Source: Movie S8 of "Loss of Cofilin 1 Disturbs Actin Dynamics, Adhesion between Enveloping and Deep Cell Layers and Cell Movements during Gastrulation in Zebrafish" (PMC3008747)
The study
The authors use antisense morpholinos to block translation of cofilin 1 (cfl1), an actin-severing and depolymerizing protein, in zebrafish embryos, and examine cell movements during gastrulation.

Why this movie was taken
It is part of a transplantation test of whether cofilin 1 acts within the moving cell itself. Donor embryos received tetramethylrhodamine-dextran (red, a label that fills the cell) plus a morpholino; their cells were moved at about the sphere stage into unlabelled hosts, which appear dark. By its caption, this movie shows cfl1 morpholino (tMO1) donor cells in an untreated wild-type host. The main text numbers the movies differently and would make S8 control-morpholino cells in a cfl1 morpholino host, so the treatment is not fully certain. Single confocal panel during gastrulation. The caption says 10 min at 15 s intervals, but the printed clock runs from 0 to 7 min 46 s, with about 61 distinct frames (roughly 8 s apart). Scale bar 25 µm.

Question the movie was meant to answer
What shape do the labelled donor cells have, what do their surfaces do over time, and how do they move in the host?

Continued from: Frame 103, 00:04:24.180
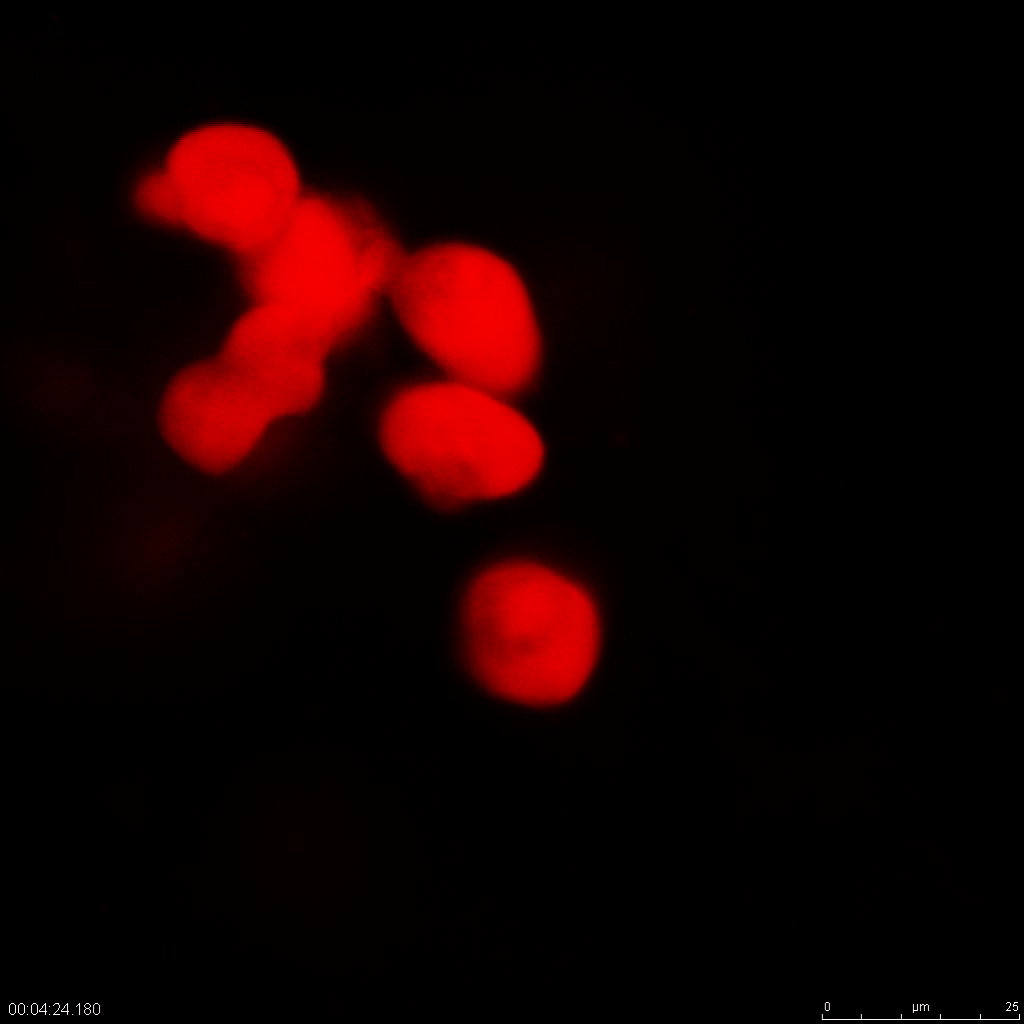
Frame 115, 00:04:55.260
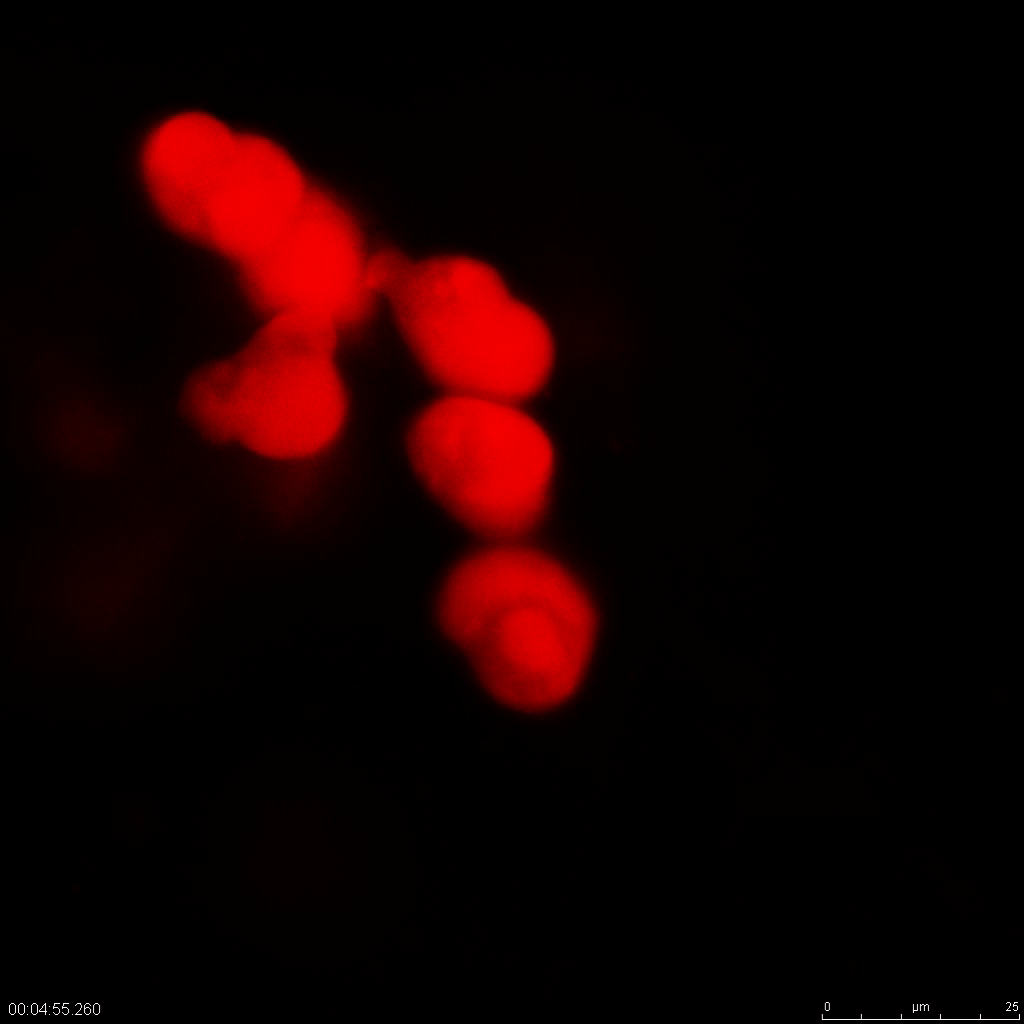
The donor next to the cluster keeps shifting its contents: cytoplasm drains from its older lobe into the bleb it launched at 4:00. That bleb swells steadily into the main, rounded body, while the old lobe dims by almost half, shrinks and wrinkles by 4:55, as expected if emptied membrane folds while cortex pulls it in. This favours one cell over two overlapping ones.

The middle cell turns its front about 5 µm toward the lowest cell and now brings its trailing flank along by about 4 µm, so its blebbing produces some translocation after all. The lowest cell is not displaced with it, which argues against whole-field drift. The strongly blebbing cell pushes out a notched front lobe, leaving a granular rear and a thin link to the cluster.

The lowest cell rebuilds a bleb from about 4:40, spreading behind a clear arc; its nucleus-like structure shifts 2–3 µm away from it. The outermost cell's bud becomes a large lobe and swings around its flank.

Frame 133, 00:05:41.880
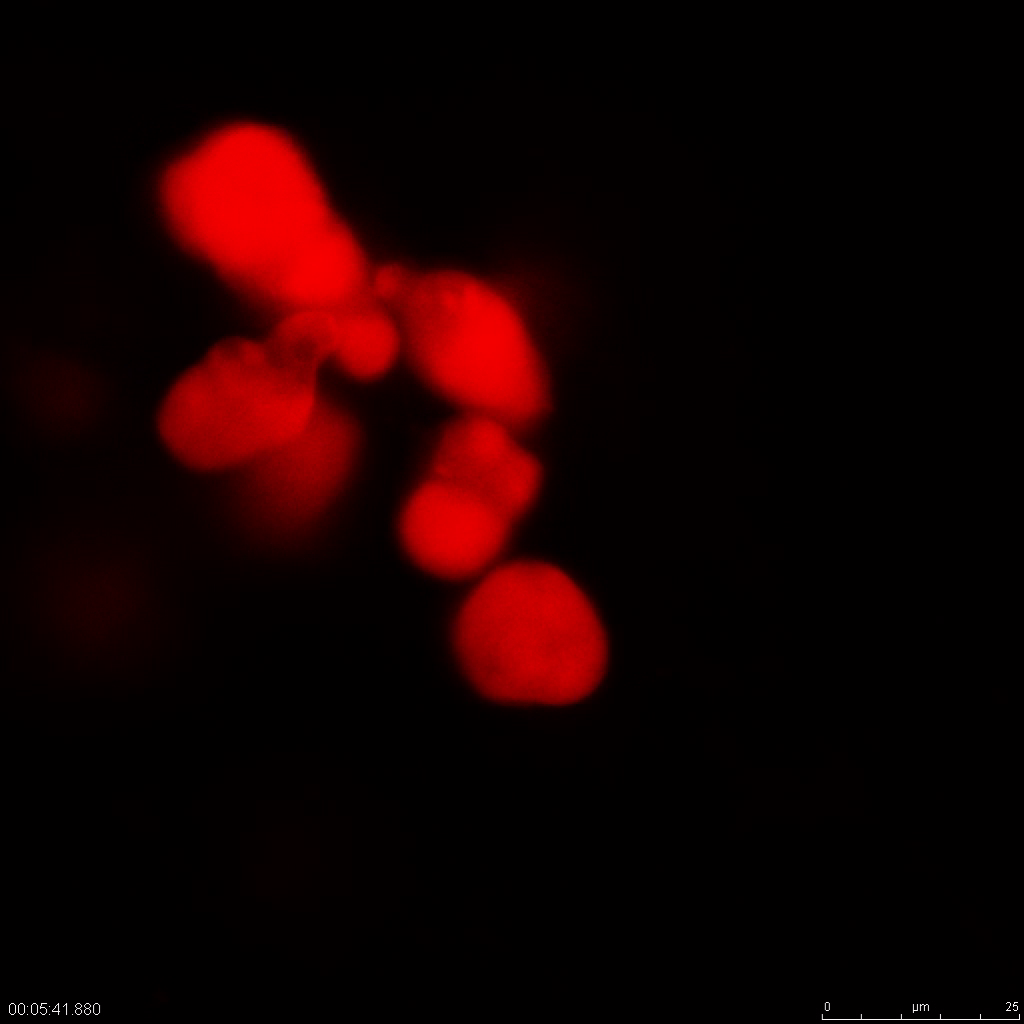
The donor next to the cluster reverses its cytoplasmic flow. Its wrinkled old lobe goes on dimming until about 5:18, then refills from about 5:26 and pushes out roughly 3 µm, while the flank formed by the newer bleb draws back about 4 µm. A dim, curved neck still reaches the cluster. At 5:34 a round bud appears beside its tip, directly below the inner cluster cell, which shrinks as the bud fills, so the bud is more likely that cell's bleb than this donor's. The blurred donor behind brightens, probably entering focus, but could be another lobe of the same cell.

The middle cell smooths, then launches a bleb at 5:26 that necks off and reaches about 13 µm within 16 s. The body left behind crumples and dims, as expected if contractile cortex is squeezing cytoplasm through the neck.

The lowest cell reabsorbs its bleb and rounds up. The strongly blebbing cell smooths its notch and gains 2–3 µm, still tethered. The outermost cell absorbs its large lobe and throws a new bud beside it at 5:18, which merges into the broadening body. Its outer edge ends 4–5 µm back toward the cluster, so that whole protrusion is lost.

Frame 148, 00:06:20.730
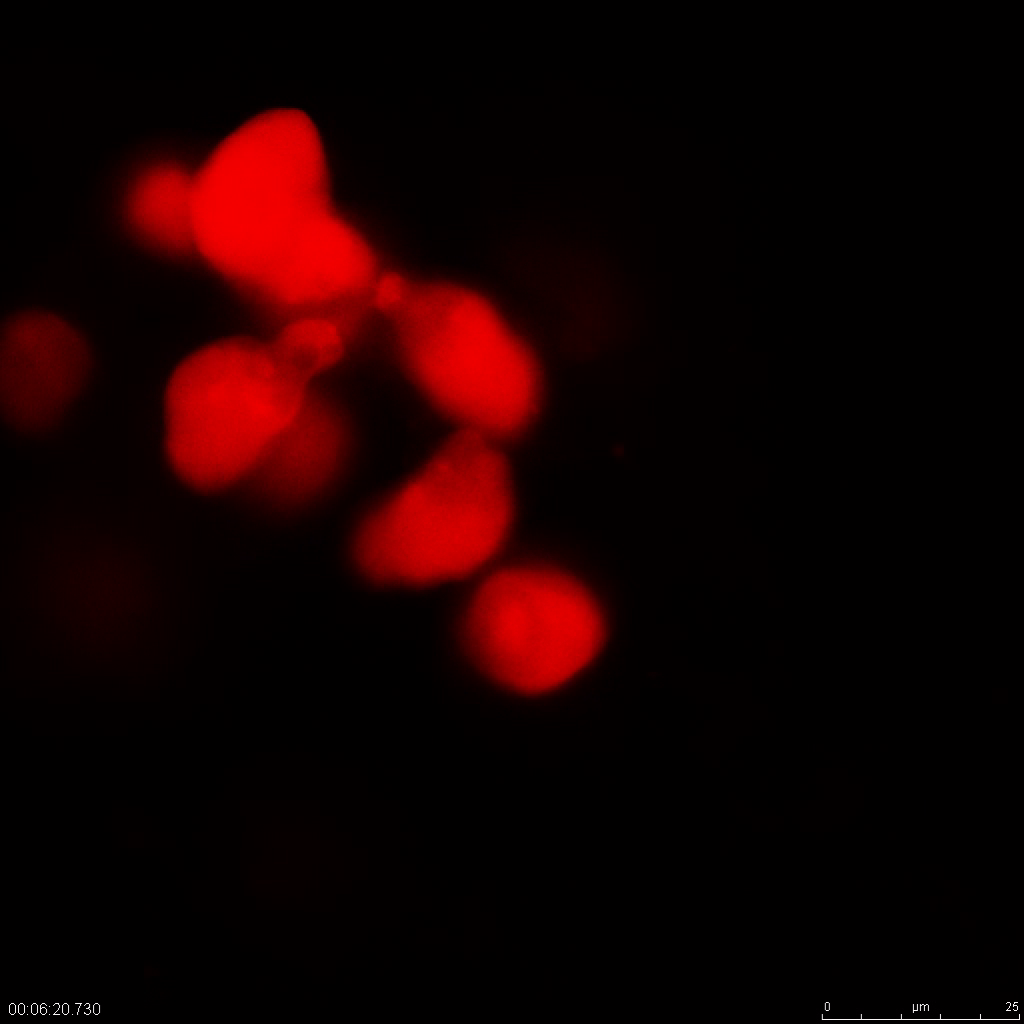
The middle cell now turns its bleb into real movement: cortical contraction behind the bleb probably keeps squeezing cytoplasm forward until the rear is pulled in. The notch between bleb and body opens out by about 5:57, and the front gains 5–6 µm in all. The crumpled rear draws in by about 3 µm along one flank and tapers, but its tip still reaches the strongly blebbing cell, perhaps held by adhesion.

The donor next to the cluster keeps refilling its old lobe, whose wrinkles smooth out as it swells about 3 µm. The bud at its neck fades after 5:57 and is gone by 6:20, a bleb-like lifetime of under a minute. The inner cluster cell is at its smallest as the bud fades and regains size by 6:20, so the bud was probably its bleb, filled and then drawn back.

The outermost cell pushes up a blunt peak by 5:57 while its flank withdraws about 4 µm. A blurred lobe then appears there from 6:05, either its out-of-plane bleb or another donor. The lowest cell bulges briefly at 5:49 and rounds up, without sustained travel. A distant donor brightens while the blurred one dims, so cells or focus are shifting in depth.

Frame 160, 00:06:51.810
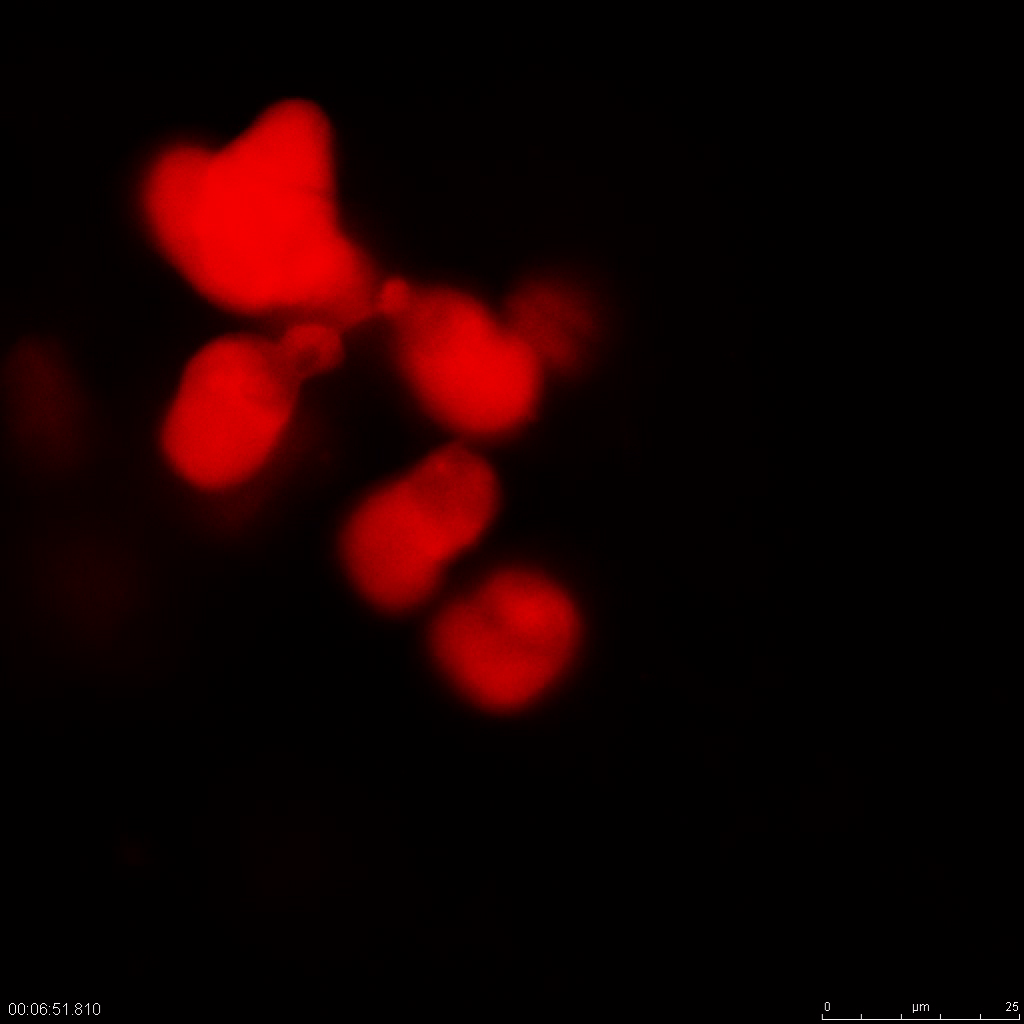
The middle cell keeps moving forward, probably because contraction behind its front keeps squeezing cytoplasm ahead. Its front gains about 3 µm without brightening; the whole cell dims slightly, so the flow itself is not seen here. A notch forms on the flank facing the lowest cell, while the rear draws in by about 2 µm, opening a narrow gap from the strongly blebbing cell it had touched. That contact did not hold it for long.

The lowest cell, mostly stationary until now, spreads a bleb over the flank nearer the middle cell. After 6:28 that side advances about 4 µm and the opposite edge withdraws about 3 µm. The nucleus-like structure hardly follows, and an arc, probably old cortex, separates it from the bleb, so this is not yet a true step.

The outermost cell's blurred lobe sharpens and merges with the body, favouring its own bleb, though an overlapping donor remains possible. Another blurred body appears beside a new indentation in the strongly blebbing cell, either its out-of-plane bleb or a pressing donor. The donor next to the cluster settles into a smooth oval, still tethered.

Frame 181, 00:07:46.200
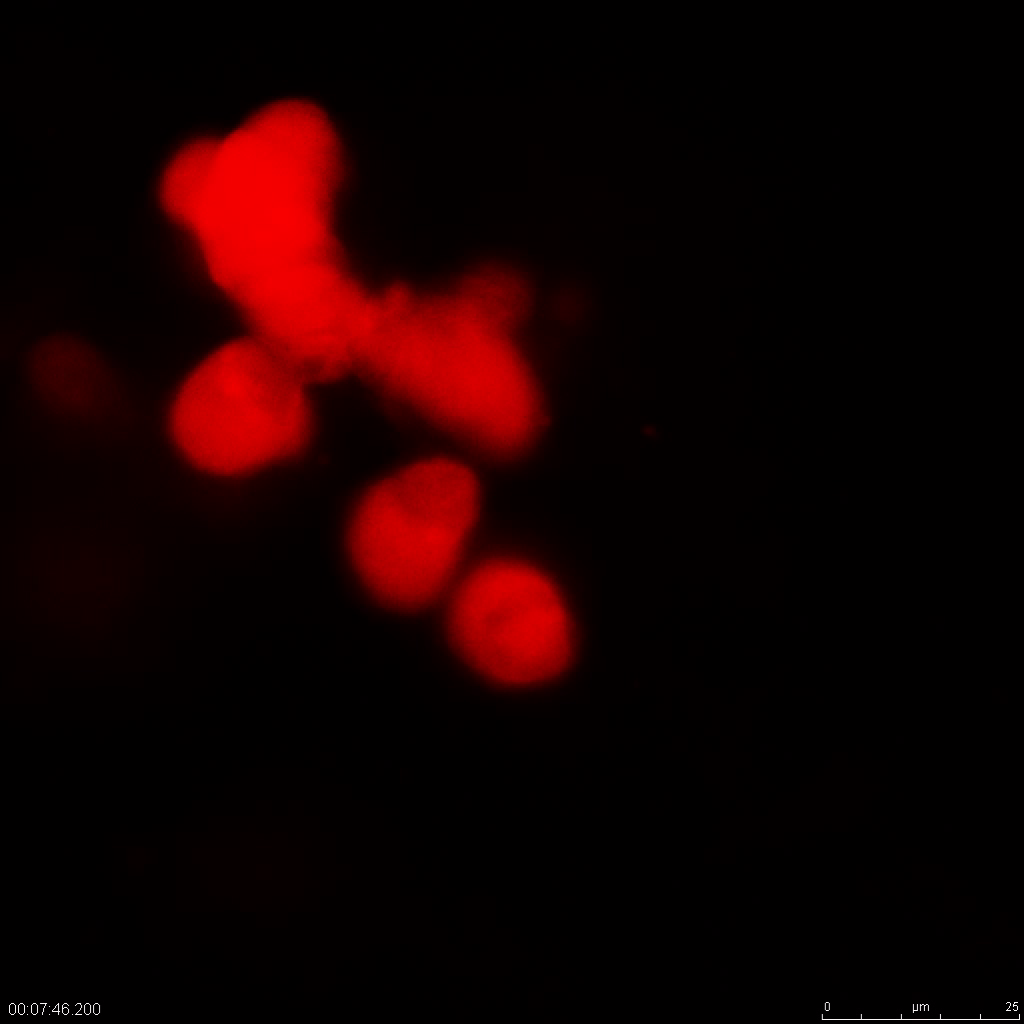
The strongly blebbing cell reopens its rear: after 7:07 a dim, broad extension fills the gap toward the cluster, while the front gains roughly 3 µm, leaving the cell spindle-shaped. The link I read as a draining tether can therefore refill, although cytoplasm entering from another depth is possible. A separate lobe appears beside the fading blurred body by 7:46.

The inner cluster cell loses its distinct outline, fading at the junction by 7:07, and the outermost cell retracts its flank lobe and narrows by 7:30. Between 7:30 and 7:38 a bright extension about 9 µm long fills that junction. This is fast enough for a bleb and lies where the inner cell had been, so it may be that cell's cytoplasm returning rather than the outermost cell's; overlap hides the owner. A new flank bud appears on the outermost cell by 7:46. The middle cell's front stalls while its rear draws in about 2 µm, making it more compact. The lowest cell loses its bleb, bulges opposite, then rounds up about 2 µm from where it stood at 6:51 and 5–6 µm from its place at 0:00.

Over the whole movie, vigorous blebbing stays mostly local and reversible in most in-focus donors, yet the middle and strongly blebbing cells end 15–20 µm from their starts. That fits cortical imbalance after cofilin loss, but needs certain treatment identity to prove it.

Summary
Gastrula cells can move by blebbing: the contractile cortex pressurises the cytoplasm, weakly held membrane bulges, and regrowing cortex pulls it back or the rear follows it forward. Cofilin normally disassembles old filaments, keeping that cortex balanced. Dextran shows the cytoplasmic flow, so the cortical steps here are inferred.

The donors blebbed throughout, each on its own schedule, with large lobes forming within about 8–30 s. In the lowest cell, blebs swept around the flank (2:51–3:14) and retracted, leaving it round and only 5–6 µm from its start. The donor next to the cluster filled a new lobe (4:00–4:55), then refilled the old one (from 5:26). The inner cluster cell changed abruptly (3:30–3:38) and later probably sent out and withdrew a bud (5:34–6:20). Two cells kept their gains. The strongly blebbing cell advanced mainly in one direction, with a tethered rear. The middle cell reoriented repeatedly, then necked off a bleb (5:26) and drew its rear forward (by 6:20). Each ended roughly 15–20 µm from its start.

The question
The donors are round to oval when quiet and become lobed, necked or spindle-shaped as they bleb, with no shared elongation. Their surfaces throw out broad, smooth blebs, sometimes travelling around the cell, and briefly crumple where cytoplasm drains (0:00, 4:55, 5:41). Movement differs between cells: two moved about 2 µm/min on average, in different directions, while the outermost cell, the lowest cell and the donor beside the cluster moved little overall (compare 0:00 with 7:46).

Companion movies give a comparison. Control-morpholino donors in an untreated host (S7) are angular or tapered and nearly static: their outlines shift about 0.2 µm per 15 s on average, against about 1 µm here. By their captions, control donors in a morphant host (S9) also lack broad blebs, while morphant donors in a morphant host (S10) bleb much as here. This supports the caption's reading of S8 and a fault that lies within the moving cell. It is not proof: under the main text's numbering these would be control cells in a morphant host, so the host would be the cause, and each condition is one movie. Depth and donor overlap also limit the reading.

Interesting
1. The lowest cell's blebs travel around it while its nucleus-like structure barely shifts (2:51–3:14). This could mean that membrane–cortex detachment spreads sideways without traction. Isolated control zebrafish progenitors also show such circus movements, and weakening membrane–cortex attachment makes blebs larger and more frequent and lowers directional persistence (PMC2994655). So the travel alone does not mark cofilin loss. I am fairly confident of the travel, less of the mechanism. Membrane and F-actin reporters, with ezrin activation to strengthen attachment, would test it.

2. Cytoplasm transfer can reverse or become a step: the donor beside the cluster refills its old lobe (5:26–6:20), whereas the middle cell pulls its rear in. In confined melanoma cells cofilin-1 is enriched at bleb necks, and losing it together with ADF gives smaller blebs with long necks, many failing to retract (PMC8253594). The large blebs here mostly do retract, so cell type, confinement or remaining ADF may matter. I am moderately confident of the reversal, given focus changes. Volumetric imaging with nuclear and myosin reporters, plus local myosin inhibition, would test what decides it.

3. The strongly blebbing cell's thin link to the cluster dims, then a broad extension fills that gap (3:53, 7:46). An adhesive tether might hold the rear and let it refill, but the inner cluster cell lies at the same junction, so this is tentative. Donors labelled in different colours would identify the membrane's owner; cutting the link or lowering E-cadherin would test its role.

